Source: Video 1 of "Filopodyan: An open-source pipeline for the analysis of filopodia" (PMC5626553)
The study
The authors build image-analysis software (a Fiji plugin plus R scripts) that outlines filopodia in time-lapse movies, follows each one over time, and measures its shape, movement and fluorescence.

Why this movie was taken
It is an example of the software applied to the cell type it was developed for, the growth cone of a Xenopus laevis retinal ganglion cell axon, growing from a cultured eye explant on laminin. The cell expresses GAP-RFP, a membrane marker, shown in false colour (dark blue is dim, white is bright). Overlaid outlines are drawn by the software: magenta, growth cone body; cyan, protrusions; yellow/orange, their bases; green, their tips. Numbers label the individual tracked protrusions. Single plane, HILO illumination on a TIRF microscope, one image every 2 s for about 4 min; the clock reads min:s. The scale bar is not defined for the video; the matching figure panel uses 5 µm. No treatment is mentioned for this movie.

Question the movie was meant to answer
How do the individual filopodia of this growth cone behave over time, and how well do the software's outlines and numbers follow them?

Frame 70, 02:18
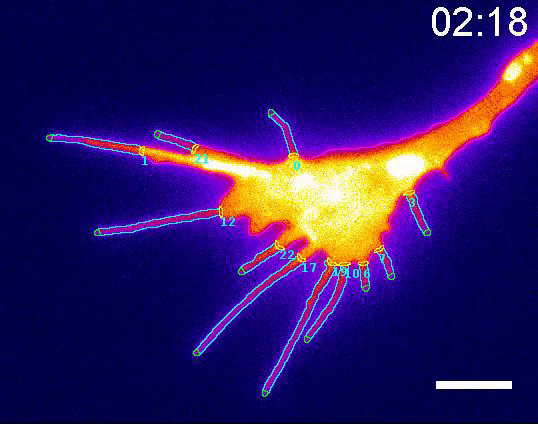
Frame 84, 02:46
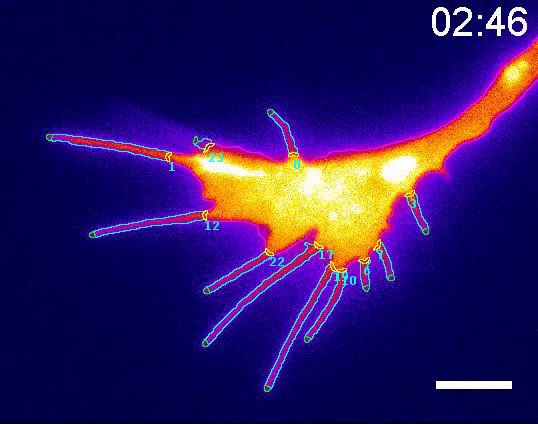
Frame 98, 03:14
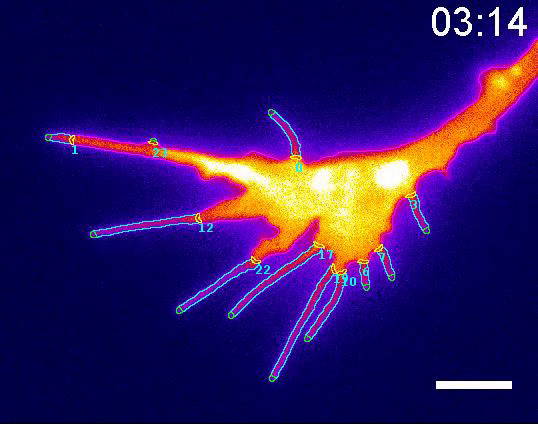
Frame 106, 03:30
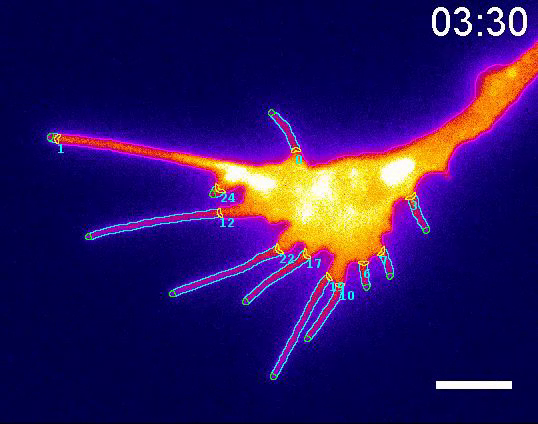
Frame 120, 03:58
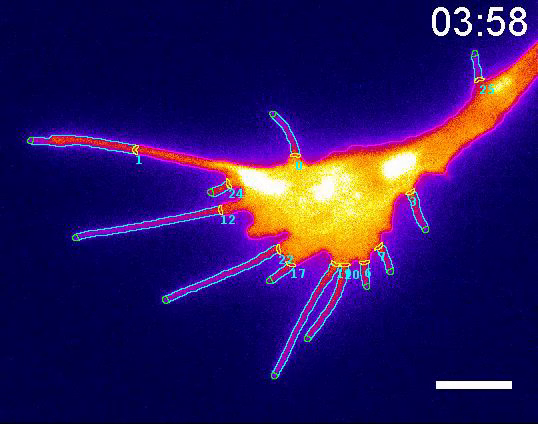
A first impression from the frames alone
A slowing shaft swelling is followed at the same site by a one-sided bulge and then a new filopodium (25). Frames: the second swelling creeps along the shaft and nearly stalls late in the movie. The shaft margin beside it bulges on one side by 03:10, the bulge persists to about 03:36 and flattens by 03:44, and 25 protrudes from that region by 03:50 and is longer at 03:58. Established elsewhere: collateral branches often begin as a local actin patch or small veil that gives rise to a filopodium, and organelles or membrane carriers can accumulate at such sites. Inference: this could be the first step of an axonal branch triggered where the swelling pauses, or a travelling growth-cone-like wave unfolding into a protrusion. It is one event near the edge of the field, so coincidence is possible.

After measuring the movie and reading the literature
Axon bulge beside a slowing swelling sprouts filopodium
In one frog retinal axon, a bright lump creeping along the shaft slowed, the axon edge beside it bulged to one side, and about 40 seconds later a thin protrusion grew from the shifted bulge; it happened once, and whether the lump caused it is untested.

This is one event in one axon, and its cause cannot be tested here: only a membrane marker was imaged, and neither of the two other movies with retinal axon shaft (Videos 5 and 6) shows a moving swelling that slows in view.

What is seen is clear. Behind the growth cone, a bright body with a smaller satellite creeps toward the growth cone along a stationary shaft, slowing from about 2.5 to 0.8 µm/min and then showing no forward motion over frames 100-112. The upper shaft edge beside it rises slightly by frames 88-91, then abruptly from frame 93, by about 1 µm; the opposite edge does not move. At onset, bulge and swelling coincide to within a few pixels, and the swelling arrived first. Filopodium 25 is outlined from frame 115 and grows about 1.6 µm in the last 10 s.

Several measurements go against the original account. The bulge does not flatten first; its centroid shifts about 1 µm toward the growth cone and the filopodium grows from that displaced margin. The main body fades while the bulge grows, and the spot present at emergence seems to include the satellite. A noisy fit has that spot moving again, 0.9 µm/min, as 25 appears. Haze above the future site is raised from frame 98, so an out-of-focus process may already have been there. Small edge bumps occurred when the swelling was elsewhere, at frames 21-24 and 62-65, without filopodia. The brighter first swelling, visible only on its last stretch, had no comparable bulge.

The most economical reading is a local veil that produced an ordinary shaft filopodium; that the veil is actin-based is inferred. In Videos 5 and 6, bulges and protrusions form without a moving swelling, so a swelling is not required. Fading could mean dispersal or loss of focus. A branch is not shown.

A causal role remains plausible from the nearest known work: in Xenopus retinal axons in vivo, RNA granules dock just before 84% of filopodial protrusions, against 16% at random sites. Actin patches precede sensory-axon filopodia and stationary mitochondria mark branch sites. The swelling's speed overlaps actin waves, but it lacks a lateral lamella before the bulge.

The passages, figures and supplement examined in the source paper do not report the event, and shaft filopodia were excluded from its curated data. What is left as new is one membrane-rich swelling fading beside a sliding bulge, which needs many axons with actin and organelle labels.

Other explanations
1) The slowing swelling locally triggers the bulge: about 20%. For: bulge onset beside the swelling, after its arrival, while A fades. Docked RNA granules precede 84% of filopodial protrusions in RGC axons, so a trigger is plausible, but GAP-RFP does not show what the swelling is. Against: n = 1; the filopodium is offset 0.7-1.3 µm; the spot was moving again, by a noisy fit, when 25 emerged. A small upper-edge bump at arc 92-103 in frames 62-65 arose while the swelling was about 25 px away, and a lower-edge one at arc 87-96 in frames 21-24 when it was out of view; neither made a filopodium. The brighter first swelling, seen only over its last ~60 px into the neck, had no comparable one-sided bulge, a weak comparison.
2) Growth-cone-like actin wave: about 7%. For: 0.8-2.5 µm/min overlaps 2-3 µm/min. Against: before frame 92 the body is internal with little lateral lamella.
3) Passive displacement, or a protrusion coming into focus: the swelling rolls sideways or out of the single plane, or 25 was already there out of focus. About 12%. For: the spot nears the upper edge at frames 92-97; A's fading; the haze from frame 98. Against: the bulge outlives A's brightness and shifts without it; the tip then lengthens.
4) Segmentation artefact: about 1%. The bulge is in the fluorescence itself.

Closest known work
Nearest opened: PMC5563073 (Wong 2017), Xenopus RGC axons in vivo. RNA granules dock over 10 s just before 84% of new filopodial protrusions, versus 16% at random sites; mitochondria are reported at branch-emergence sites too. Same: cell type, and a moving axonal body stops before a shaft protrusion. Differs: RNA label, average 10-11 µm/min, quantified; no bulge in the passages read. Left as new here: only the look of a GAP-RFP-rich swelling fading beside a one-sided, shifting bulge, n = 1.
PMC8899016 (opened): actin patches are platforms for axonal filopodia, and stationary mitochondria mark branch sites. Differs: mouse sensory axons, actin label.
PMC8714070 (opened): shaft branches from filopodia, lamellipodia or mixed precursors. Differs: hippocampal neurons, hours.
PMC4805541 (opened): actin waves, 2-3 µm/min, widening neurites. Differs: pre-axon neurites.
PMC5741660 (opened): actin waves; the searched words returned only a reference.
PMC6333918 (late endosomes in RGC axons): abstract only.
PMC2845293 (Flynn 2009, growth cone-like waves and branching): not in the open collection; title only.

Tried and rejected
Frame repeats or splices: none. Shaft drift: landmarks static. Bulge preceding the swelling's arrival: rejected for the sustained bulge from frame 93, although a smaller bump at frames 62-65 lay ahead of the swelling and vanished. Conservation of swelling brightness into the bulge: summed signal over arc 85-125 rises 325 to 374 (frames 93-109), but inversion is non-linear and B enters, so uninformative. First swelling as internal comparison: no bulge, only its final ~60 px visible. Repeat in Videos 5 and 6: not seen, by eye only. Not run: a randomised position test across axons, which needs many events.

